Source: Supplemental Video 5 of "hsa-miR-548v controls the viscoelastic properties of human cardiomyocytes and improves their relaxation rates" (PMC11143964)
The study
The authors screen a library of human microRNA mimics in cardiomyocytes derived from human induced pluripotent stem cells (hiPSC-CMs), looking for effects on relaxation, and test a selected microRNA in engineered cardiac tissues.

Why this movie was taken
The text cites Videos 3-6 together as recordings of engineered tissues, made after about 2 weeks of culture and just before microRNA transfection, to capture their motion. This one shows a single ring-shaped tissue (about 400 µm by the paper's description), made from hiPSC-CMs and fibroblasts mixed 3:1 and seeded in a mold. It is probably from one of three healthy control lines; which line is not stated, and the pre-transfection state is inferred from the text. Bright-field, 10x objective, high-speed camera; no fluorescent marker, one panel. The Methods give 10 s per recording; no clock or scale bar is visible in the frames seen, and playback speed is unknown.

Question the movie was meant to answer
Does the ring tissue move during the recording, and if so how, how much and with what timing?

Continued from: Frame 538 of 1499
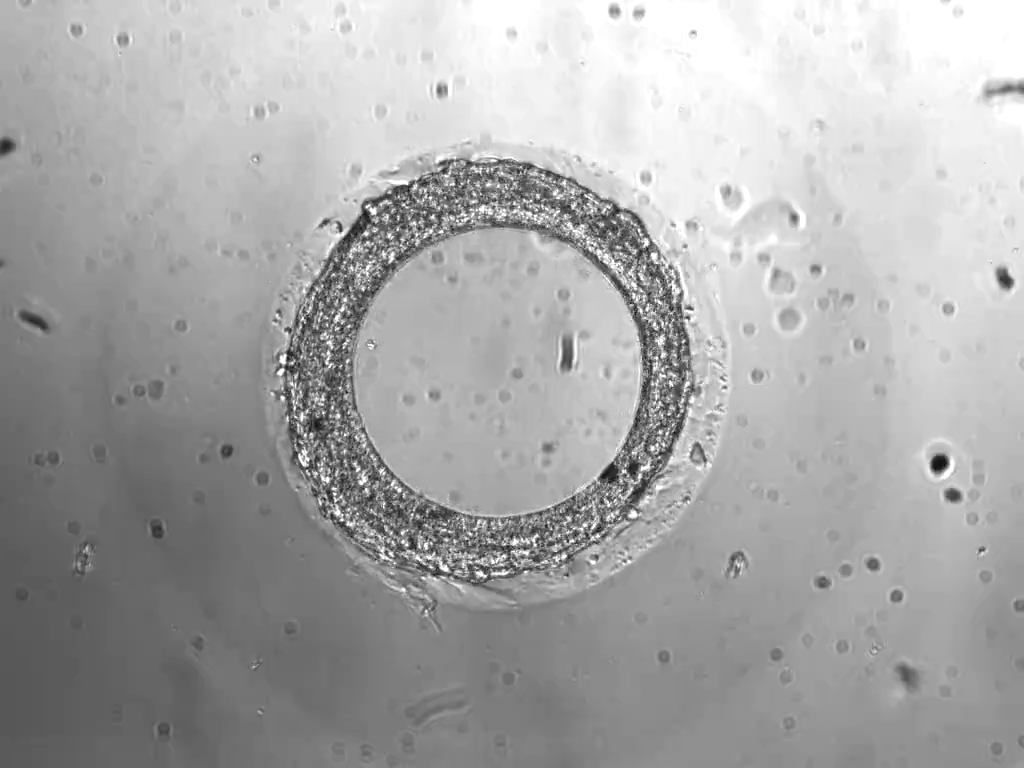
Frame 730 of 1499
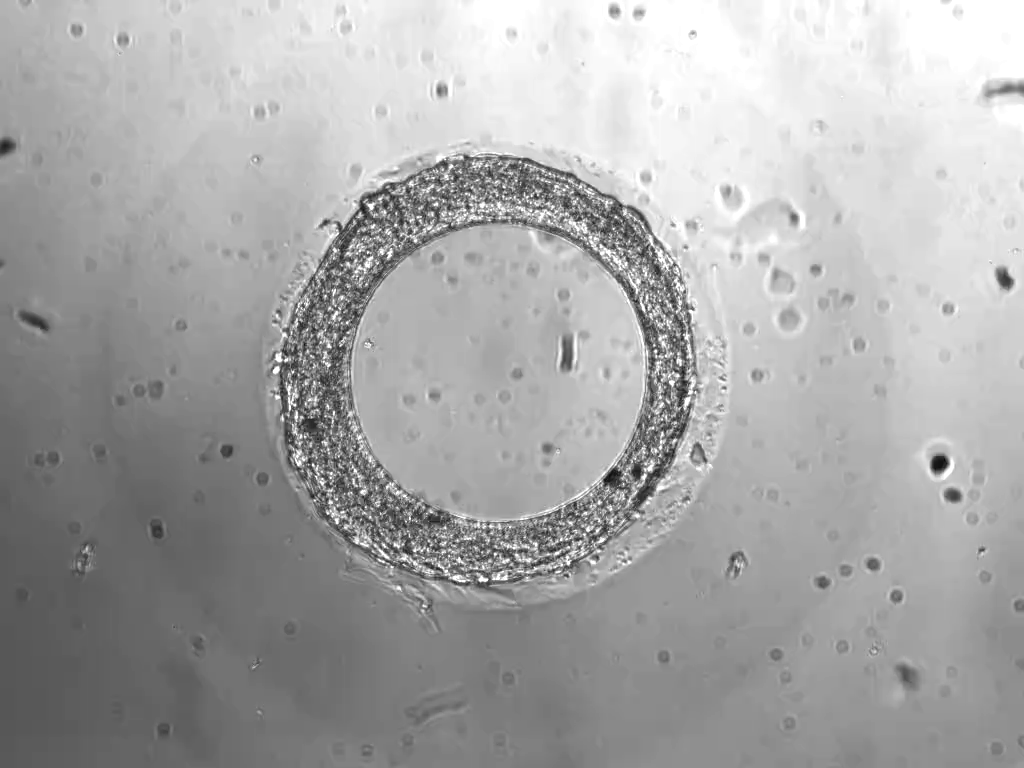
The cardiomyocytes finish relaxing from the third beat, and the ring rests in diastole again. Its opening regains the last 3% or so in diameter, nearly all of it by about frame 560. The muscle band and its border then hold the same position through frame 730, with no extra beat or after-contraction long enough to be caught.

Three cycles now end at the same resting length, so neither lasting cross-bridge tension nor matrix creep visibly builds up from beat to beat. Movement fills only about a quarter of each cycle, leaving roughly 1.2 s of rest at the assumed rate. That pause probably gives SERCA and the sodium-calcium exchanger ample time to lower calcium. Complete re-lengthening at this slow rhythm therefore doesn't show how the ring would cope with faster beating, when slow relaxation could leave residual tension.

The continued rest fits the intervals so far, about 252 and 245 frames, which put the fourth beat at about frame 743-750.

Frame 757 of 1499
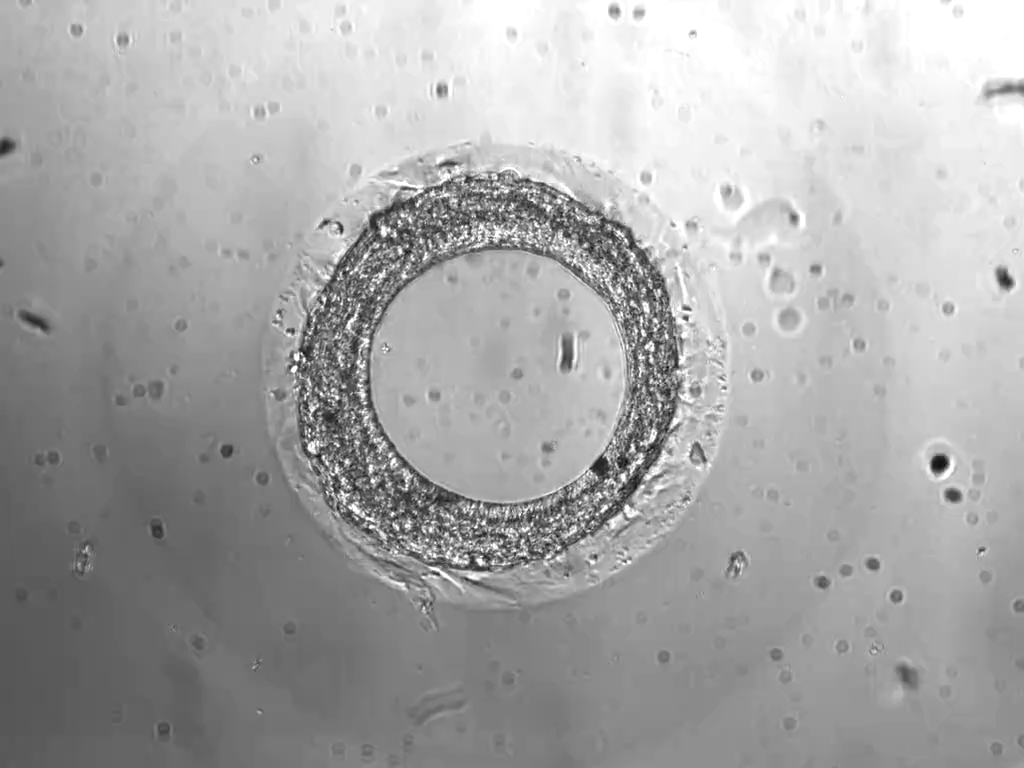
The cardiomyocytes fire a fourth time, and the ring has nearly reached peak shortening. Its opening is still at diastolic size in frame 742, about 6-7% narrower by 748, 11-12% by 753 and 14% by 757. Slowing over the last four frames again suggests that cross-bridge pull is nearing balance with a rising elastic load.

This beat reaches each stage of shortening about 245 frames after the third, so three intervals now agree to within several frames. The trigger is therefore steady, whether from a dominant pacemaker region or an external pulse.

The wall thickens and the opening stays nearly round. Fine radial lines become clearer along part of the inner margin, probably where cells and matrix are bunched together as the circumference shrinks. A second, tiny speck well inside the opening also shifts toward the centre, by less than the border does. Graded motion away from the wall strengthens the case for a soft core that deforms throughout, as in published rings built around a deformable hydrogel pillar (PMC11001295). Relaxation has not begun.

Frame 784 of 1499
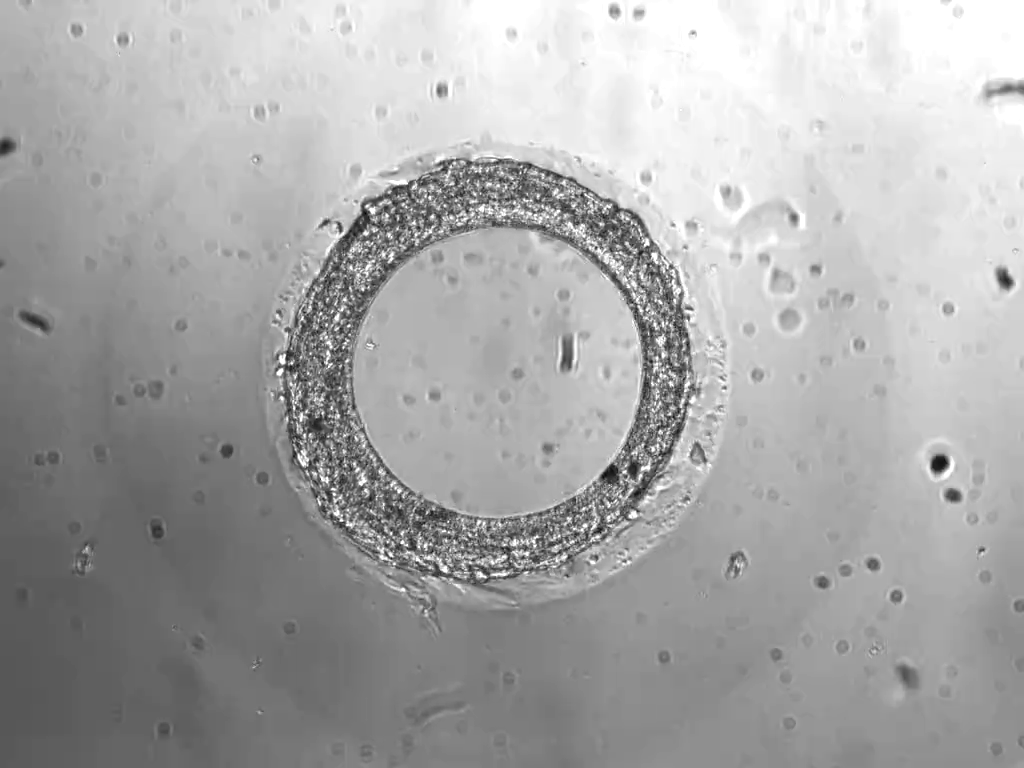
The cardiomyocytes finish the fourth contraction, hold it briefly and then release most of their active tension. The opening shrinks slightly more to about 15% below diastolic diameter, stays there through frames 761–766, and has begun to widen by 771. Roughly half the lost diameter is back by 777-778 and about 85% by 784, with the wall thinning evenly and the border staying round.

Half-relaxation falls about 245 frames after the third beat's, so the cells keep both their trigger interval and their contraction length. The slow-to-fast release again suggests that attached cross-bridges sustain the load at first, then detach quickly as calcium falls and thin filaments cooperatively switch off, letting elastic recoil take over.

The border speck moves outward in proportion to the opening. The finer speck deeper inside is still displaced inward at peak, by only about half the wall's travel, as expected if the core is squeezed throughout rather than dragged at its edge. The other spots seen through the opening are blurred and stay fixed, so they probably lie outside the plane of the tissue. The slow final tail is still to come.

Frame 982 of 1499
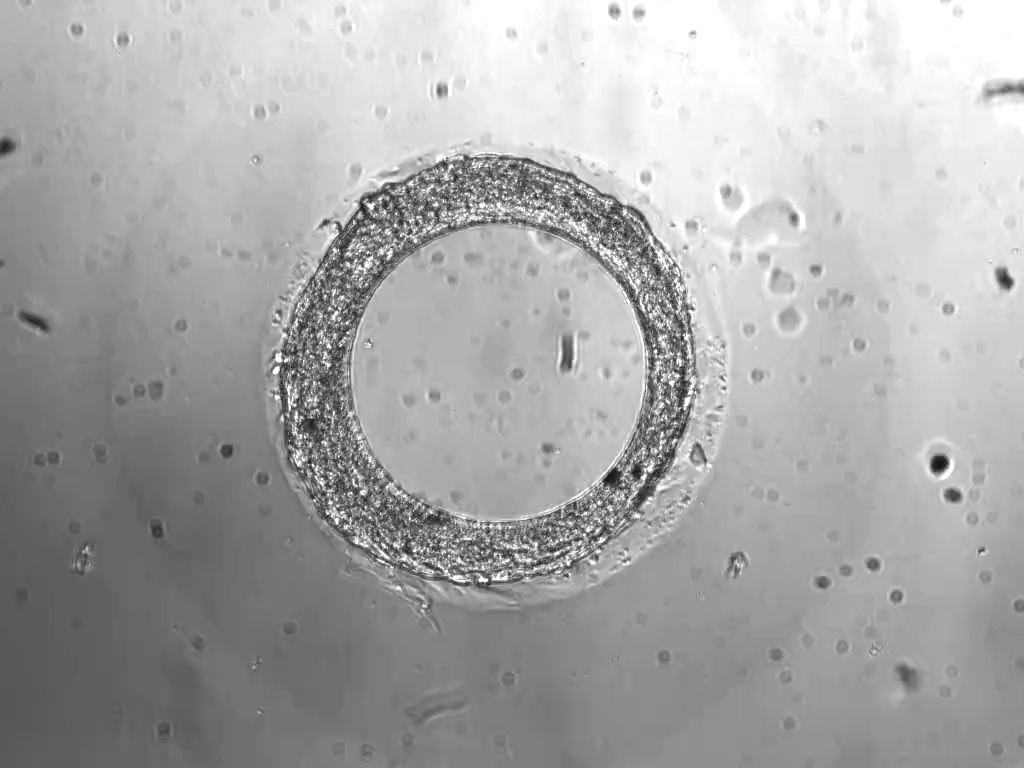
The cardiomyocytes shed their last active tension from the fourth beat, and the ring returns to diastolic rest. Its opening regains the final 2-3% in diameter, nearly all by frame 817. The band and its inner border then hold still through frame 982, about 1.1 s at the assumed rate. No extra beat as long as the earlier ones appears, though a very brief or local twitch could be missed.

Four beats now end at the same resting length, so diastolic tension looks stable over most of the recording. That baseline probably reflects passive stretch of the matrix and muscle, plus slow tonic pull from fibroblasts, balanced against whatever fills the opening. Calcium is probably low enough to leave few cross-bridges attached, although motion cannot measure it directly.

The quiet at frame 982 fits the 245-frame rhythm, which puts the fifth onset at about frame 988-992. An earlier or much later beat would weaken the case for a steady trigger.

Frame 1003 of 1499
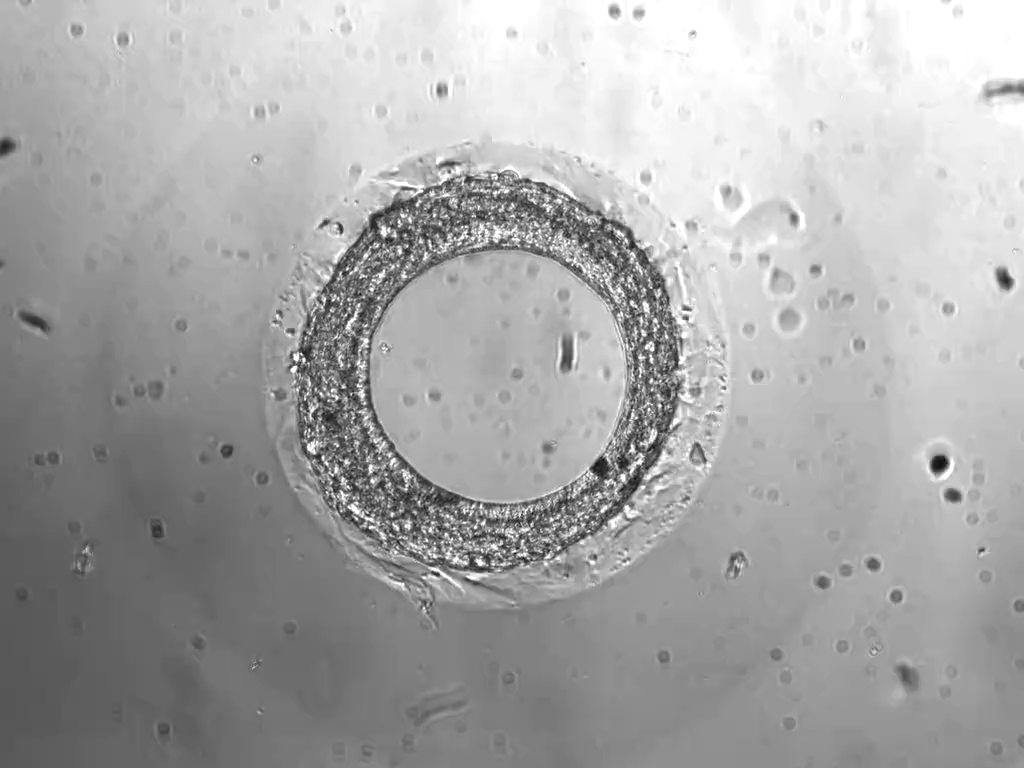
The cardiomyocytes fire a fifth time, on schedule, and the ring is close to peak shortening. Its opening is about 6% narrower by frame 993, 9% by 996, 11-12% by 999 and 14% by 1003, so shortening again slows as cross-bridge pull probably nears balance with the elastic load. Each stage comes about 246 frames after the fourth beat's. Four intervals now agree within about 3%, the last three within two frames of each other and the first some 7 frames longer. That supports a steady trigger, though it does not decide between pacemaking and external pacing.

The ring's inner circumference shortens by about 14%, but its outer one by only about 8%. This gradient needn't mean stronger inner cells: a wall that thickens as it shortens carries its inner border farther inward. The wall's projected area changes by only a few percent, which fits constant-volume muscle with little change in height. Typical muscle shortening is therefore nearer 10-11% mid-wall than the opening alone suggests. Relaxation has not begun.

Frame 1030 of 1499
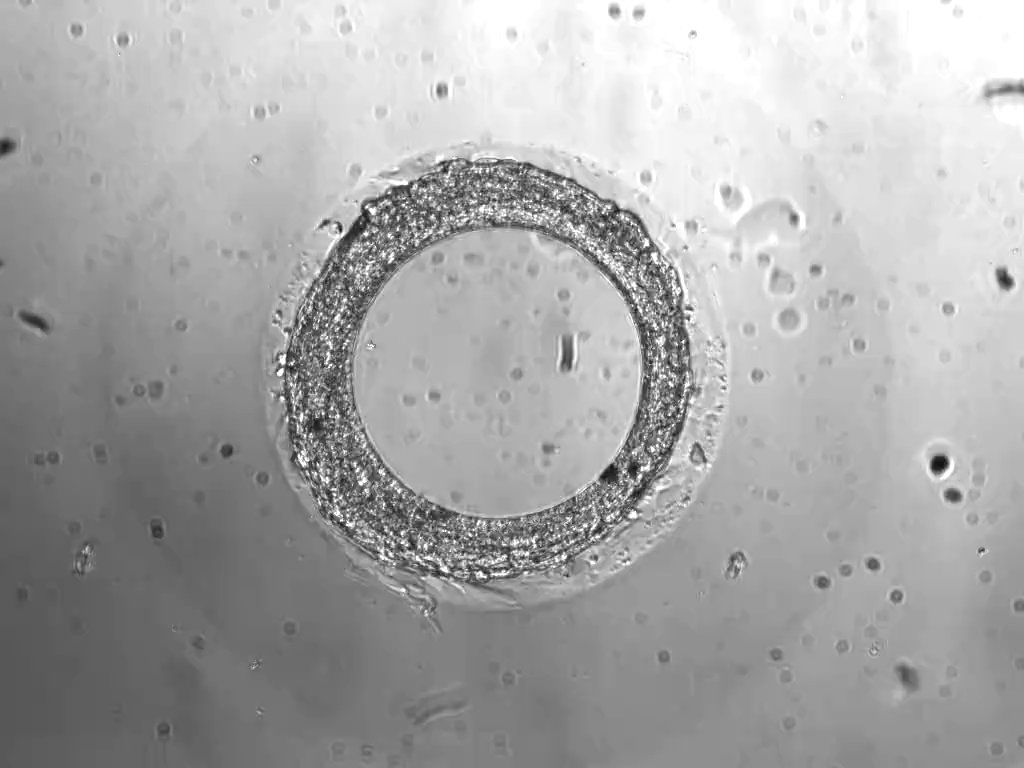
The cardiomyocytes finish the fifth contraction and pass most of the way through relaxation. The opening narrows only another 1% or so after frame 1003 and is smallest near 1007-1012, again about 15% below diastolic diameter. Roughly 15% of the loss is back by 1018, a third by 1021, half by 1024 and 80-85% by 1030. Re-lengthening is fastest between about 1018 and 1027 and is already slowing by 1030. This again suggests that falling calcium releases cross-bridges in a cooperative collapse, so recoil briefly meets little resistance, and then runs down as the elastic parts near their resting strain.

Half-relaxation comes about 246 frames after the fourth beat's, and its delay from onset is still about 35 frames, so calcium handling and cross-bridge release show no visible drift between beats. The wall thins and the border stays round.

The border speck moves almost exactly as far as the nearby wall, so on its own it would fit a tether as well as a soft core. The finer speck deeper in, which each contraction displaces by only about half the wall's travel, is the better evidence for a core that deforms throughout. The slow tail is about to begin.

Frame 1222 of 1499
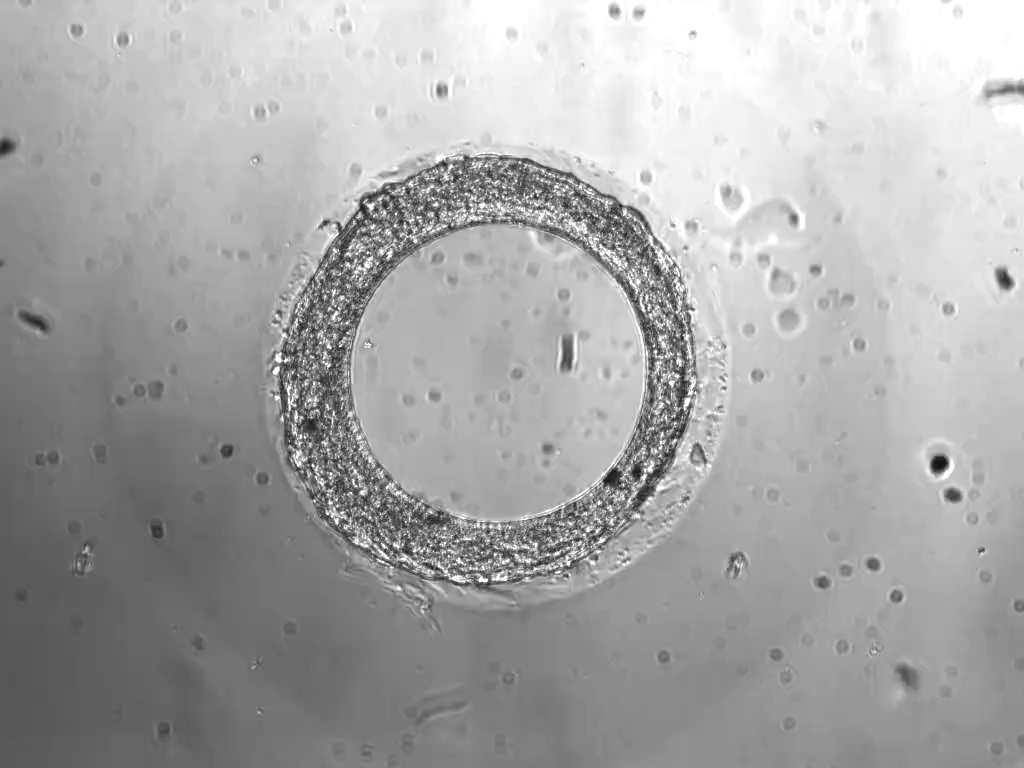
The cardiomyocytes complete relaxation from the fifth beat, and the ring settles into diastole again. Its opening regains the last 2-3% in diameter, nearly all by frame 1062, then the inner border and wall hold still through 1222, about 1.1 s at the assumed rate. No extra beat as long as the earlier ones appears, though a very brief or local twitch could be missed.

The last re-lengthening carries the border slightly farther on the thinner-walled side. Less muscle there may bear similar tension at higher stress and so stretch last, but a small shift of the whole ring could look the same.

Five full recoveries to one resting length argue against build-up of diastolic calcium or tension at this rhythm, giving a stable baseline for judging later changes in relaxation. SERCA and the sodium-calcium exchanger probably finish most of their work well before the next trigger. The 245-frame interval puts the sixth onset at about frame 1233-1237.

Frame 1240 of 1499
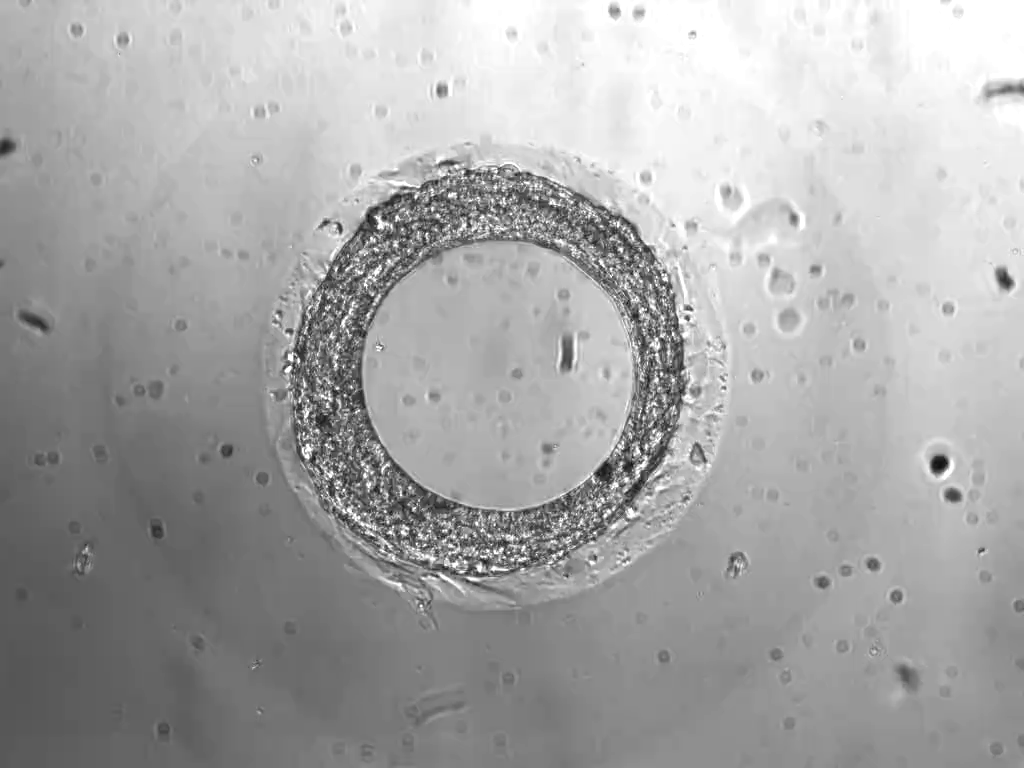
The cardiomyocytes fire a sixth time, and the ring is in the accelerating phase of contraction. The opening is still at diastolic size in frame 1231, about 1% narrower by 1234, 4-5% by 1237 and 8-9% by 1240, rather more than half of the usual peak. As before, this fits rising calcium switching on thin filaments cooperatively while elastic load is still low.

Onset falls at the early edge of my predicted window, and each stage comes about 244 frames after the fifth beat's. Over the last four intervals, 244-246 frames, the trigger and early shortening speed therefore show no visible drift.

The wall thickens while the opening stays nearly round, so no segment visibly lags. In other hiPSC-CM tissues, conduction is around 10-20 cm/s, and published rings of this design are only about 1.1 mm around (PMC11001295); at that speed a wave would circle the ring within about one frame at the assumed rate. Roundness therefore supports fast coupling but cannot reveal where the beat starts, or separate intrinsic pacemaking from external pacing. Peak shortening is still to come.

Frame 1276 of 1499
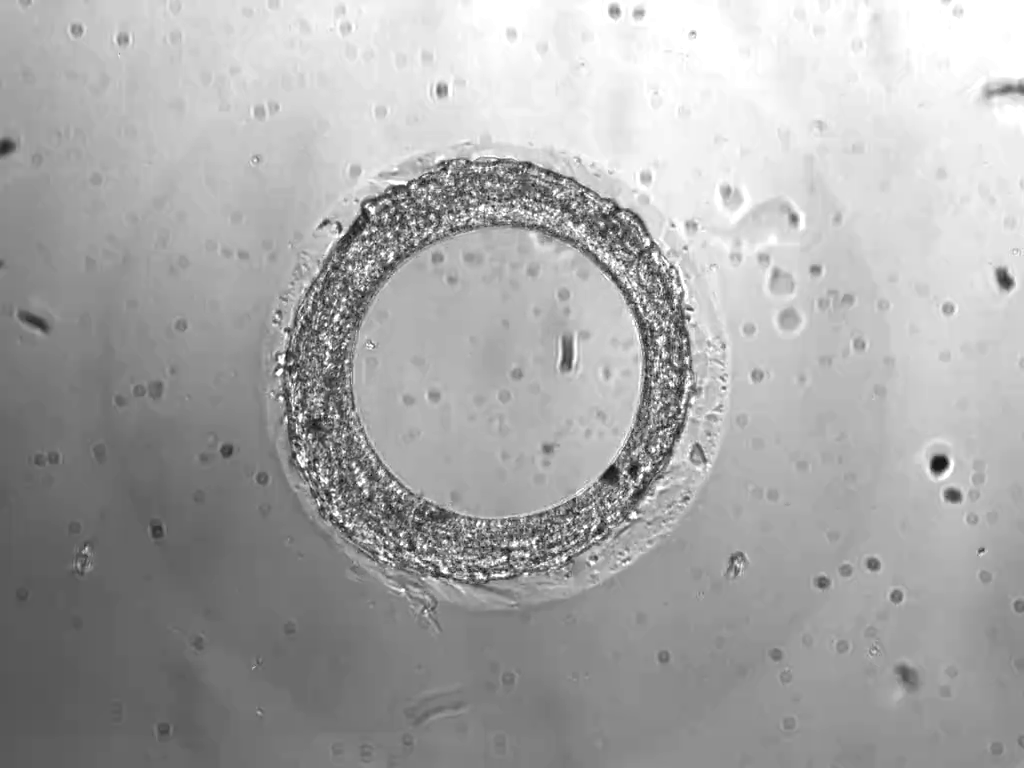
The cardiomyocytes complete the sixth contraction, then lose most of their active tension. Shortening slows after the opening is about 13% narrower at frame 1246, and peaks at 15% near 1252-1255. Only about 5% of the lost diameter is back by 1258 and 20% by 1264, then about 60% by 1270 and roughly 85% by 1276.

The fastest re-lengthening falls between about 1264 and 1273 and is already slowing by 1276, the same sequence as in the fifth beat. Half-relaxation comes 244 frames after that beat's, again with no visible drift.

The ring stays above half its peak shortening for just under 30 frames, or 0.19 s at the assumed rate. A microRNA that altered calcium removal or cross-bridge detachment could change the hold, the slope or both. The hold probably leans more on action potential length and calcium decay, the slope on detachment and recoil. The slow tail remains.

